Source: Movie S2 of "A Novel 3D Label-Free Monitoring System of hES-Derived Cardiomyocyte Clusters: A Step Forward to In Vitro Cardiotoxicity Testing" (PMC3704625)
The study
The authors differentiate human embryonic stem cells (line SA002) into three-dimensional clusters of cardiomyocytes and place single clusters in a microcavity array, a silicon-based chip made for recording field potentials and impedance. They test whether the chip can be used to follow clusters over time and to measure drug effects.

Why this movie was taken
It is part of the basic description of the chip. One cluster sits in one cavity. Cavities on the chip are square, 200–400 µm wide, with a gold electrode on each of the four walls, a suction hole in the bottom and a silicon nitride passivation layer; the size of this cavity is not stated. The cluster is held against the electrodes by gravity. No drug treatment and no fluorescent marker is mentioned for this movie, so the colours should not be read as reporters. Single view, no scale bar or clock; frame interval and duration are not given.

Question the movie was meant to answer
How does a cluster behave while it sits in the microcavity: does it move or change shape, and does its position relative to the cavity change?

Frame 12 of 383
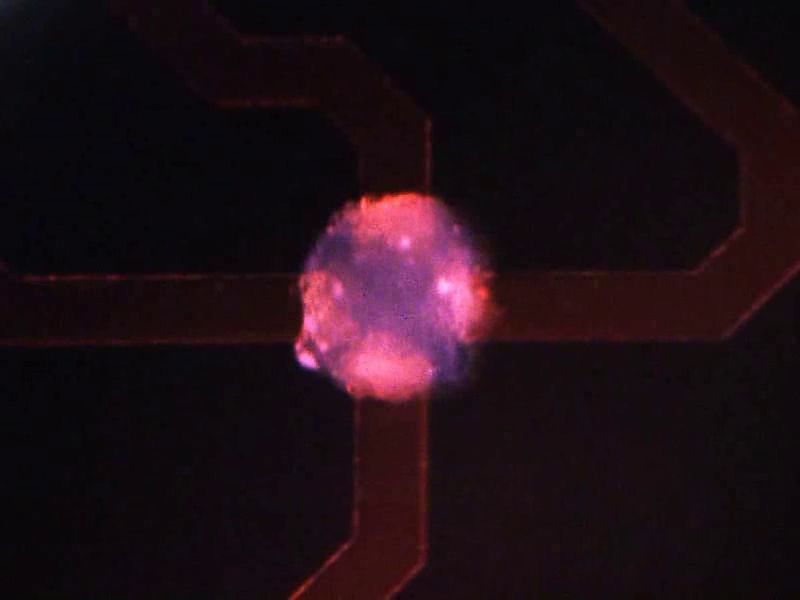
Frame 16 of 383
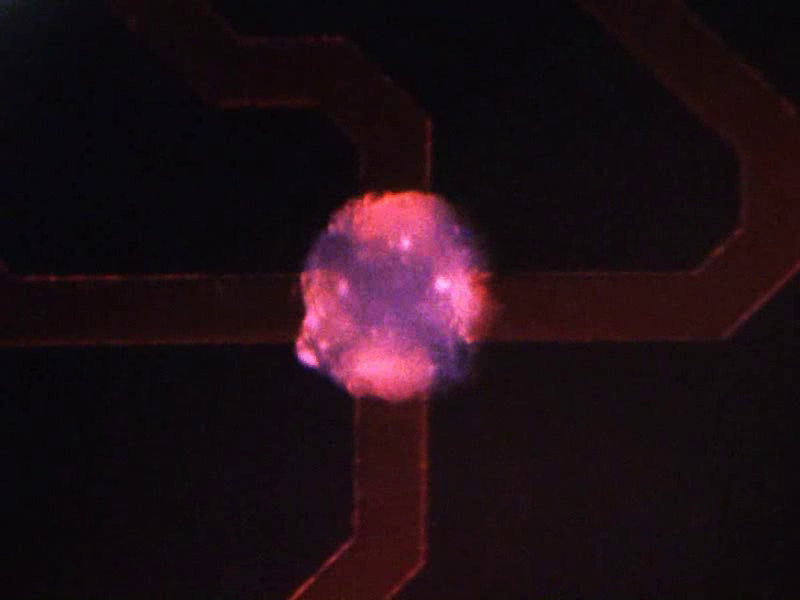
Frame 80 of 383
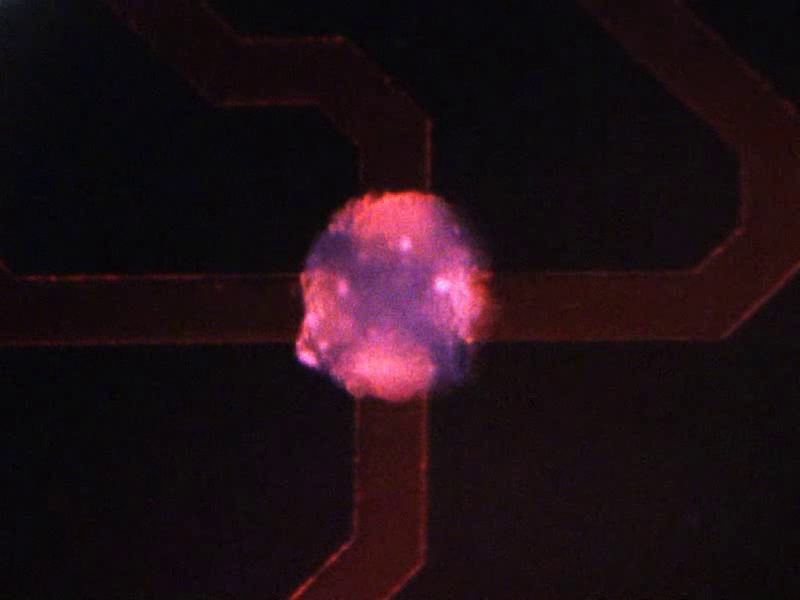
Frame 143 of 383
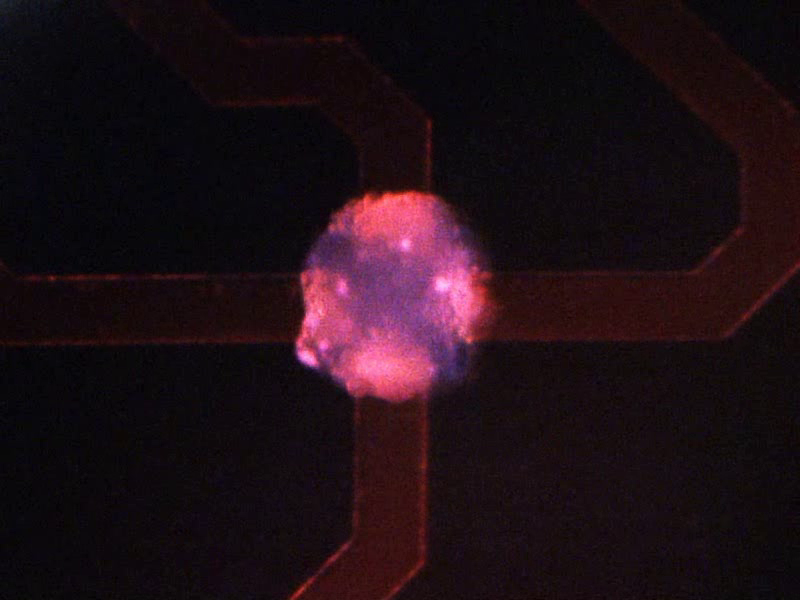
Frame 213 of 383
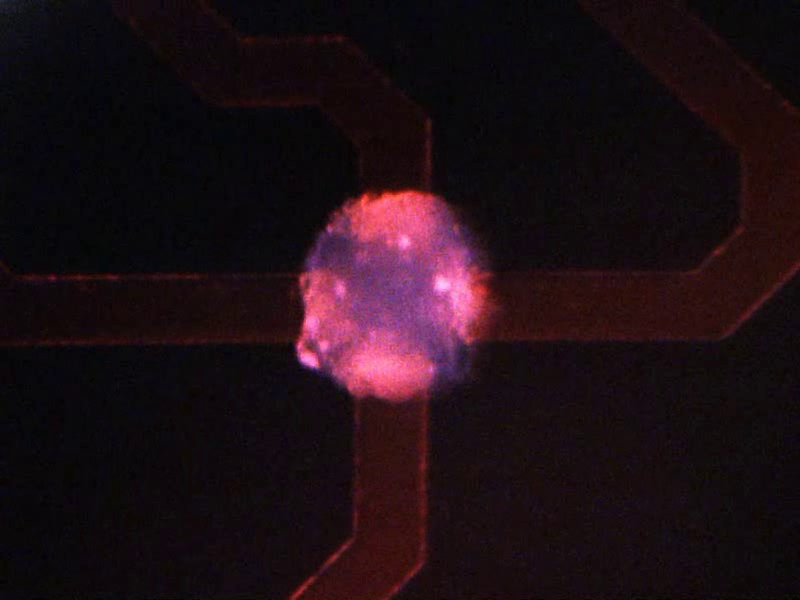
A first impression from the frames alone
Onset is synchronous within a frame, but relaxation follows a fixed regional sequence lasting several frames. Seen: regions start together to within about a frame, but return in the order right spot and upper rim (about three frames), left spot (four), lobe and left flank (five), upper spot (seven). The order recurs in beats throughout the movie. The kymograph supports it within one line: the upper rim switches back abruptly, while the left flank recovers along a slower ramp. Established: fast gap-junction spread can make activation look simultaneous at coarse sampling, while action potential and calcium transient duration can differ between cells. Inference: the sequence may reflect regional differences in action potential or calcium duration, or passive restraint by walls and neighbours. It matters because a single-electrode field potential could report a different repolarisation time on each wall, and a drug could change the dispersion without changing the beat rate.

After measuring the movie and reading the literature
Beating heart-cell ball springs back in fixed order
In all 16 cleanly filmed beats of one ball of human heart cells, surface spots started moving almost together but the left spot returned before the left edge, and one upper spot returned last; the film shows this order is real but cannot tell whether regions relax at different times or are pulled by their neighbours.

A ball of human embryonic stem-cell heart cells beats in a four-electrode cavity. The first reader saw its parts start together and return in a fixed order. The order is real. In all 16 clean beats the left spot returned before the left flank and lobe, and the upper spot after both (16/16). The right spot preceded the left spot in 16/16 and the upper rim did in 13 of 14 (a check ranks). Two trackers give the same times, about 3, 3, 4.6, 5.6, 5.5 and 7.3 frames. The chip is still and video block lag is excluded. Onset lies within a frame, with a small repeatable lag.

The cause cannot be settled here. First return is not the end of motion: the right spot and upper rim pass their resting place in 16/16 beats, while left flank and upper spot do so in none. The motion has two reproducible time courses, so it is not one shared squeeze. I first thought that a shared shift explained most of the order. Tests narrowed that. Removing shift and rotation leaves a spread of 3.4 to 7.2 frames, so rocking alone fails, although the upper rim then moves from first to nearly last. Distances between landmarks show the upper spot's lateness is largely carried motion: its distances to two neighbours release at 4.2-4.3 frames, not the 5.7-6.9 that separate regional release would give in simulation. The remaining large-change pairs cannot discriminate, and three small-change pairs release late. The left side may relax late in its own right; its local strain is late, but often also starts late.

The paper does not analyse this motion. Fig. 1B appears to show the same cluster with a field potential at each wall. Read by eye, the right wall, mechanically first, ends at about 0.28 s and the left at about 0.25 s. This speaks against wall action potential duration as the main cause, but it is one cluster, read from a small image and perhaps not recorded at the same time. Figs 2-4, S1 and S2 hold nothing on regional motion.

Related behaviour is known: in hiPSC sheets movement order departs from electrical order and passive stretch is suggested (PMC7511828). What remains new is a single free 3D case with overshoot. I put mechanical interaction in uneven tissue at 50%, regional calcium or crossbridge relaxation at 30%, action potential differences at 12%. Fast calcium imaging with motion tracking before and after rotating the cluster would decide.

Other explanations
1. Regional calcium or crossbridge relaxation differences (about 30%). For: order survives rigid-motion removal; late left strain; two modes cannot come from one common active time course in a linear elastic body (inference). Against: late strain often also starts late; the regional-release simulation misses two upper-spot pairs and the overshoot. No calcium data.
2. Regional action-potential duration differences (about 12% as main cause). For: hES clusters vary by about 100 ms within and among clusters (PMC4700458). Against: Fig. 1B appears to show this same cluster, same orientation, with one field potential per wall; by eye repolarization ends at about 0.28 s right, 0.25 s left, 0.22 s zero-crossing bottom followed by a negative phase to about 0.3 s, top ill-defined. The right side, mechanically first, is not electrically first. This is n = 1 cluster, small image, recording not known to be simultaneous, and electrodes sum over volume.
3. Rigid rocking of the loose cluster alone (about 4%): rejected as sufficient.
4. Conduction delay as main cause (about 2%). For: 0.7-frame onset lag, pixel onset/return rho 0.68. Against: too small; activation typically under 15 ms in such clusters.
5. Codec, drift or tracking artefact (about 2%): two trackers agree, chip still, blocks update.

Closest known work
Nearest: PMC7511828 (opened), hiPSC-cardiomyocyte sheets with motion vectors and field potentials: contraction order need not follow electrical order, relaxation spreads from the centre, passive stretch suggested. Same: ordered regional relaxation not set by excitation. Differs: attached monolayer. Left as new: the same kind of order in one free 3D hES cluster, with overshoot of early-returning regions.
PMC4700458 (opened): about 100 ms APD differences within and among hES clusters, activation mostly under 15 ms. Electrical only, motion blocked.
PMC10643565 (opened): contraction and relaxation times of hiPSC clusters in hydrogel differ with angle and focal plane. No within-beat regional order in the passages read.
PMC10716988 (not opened; abstract): early shortening then rebound stretch in dyssynchronous ventricles, a whole-heart analogue.

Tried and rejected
Rigid rocking alone: rejected, order persists after removal. My earlier claim that landmark lengths collapse the whole sequence: narrowed to the upper spot, since a simulation showed five of seven pairs have little power. Codec lag, duplicates, drift: not the cause. Divergence maps: too patchy. Small-window strain at bottom, left spot, centre, and lower right: window-dependent or wide intervals, not used. Flow on empty background: unreliable, SD about 1 px. Movie S1: not trackable. Milliseconds: frame rate unknown; 25 fps would give about 98 bpm, near the paper's mean, an assumption only.

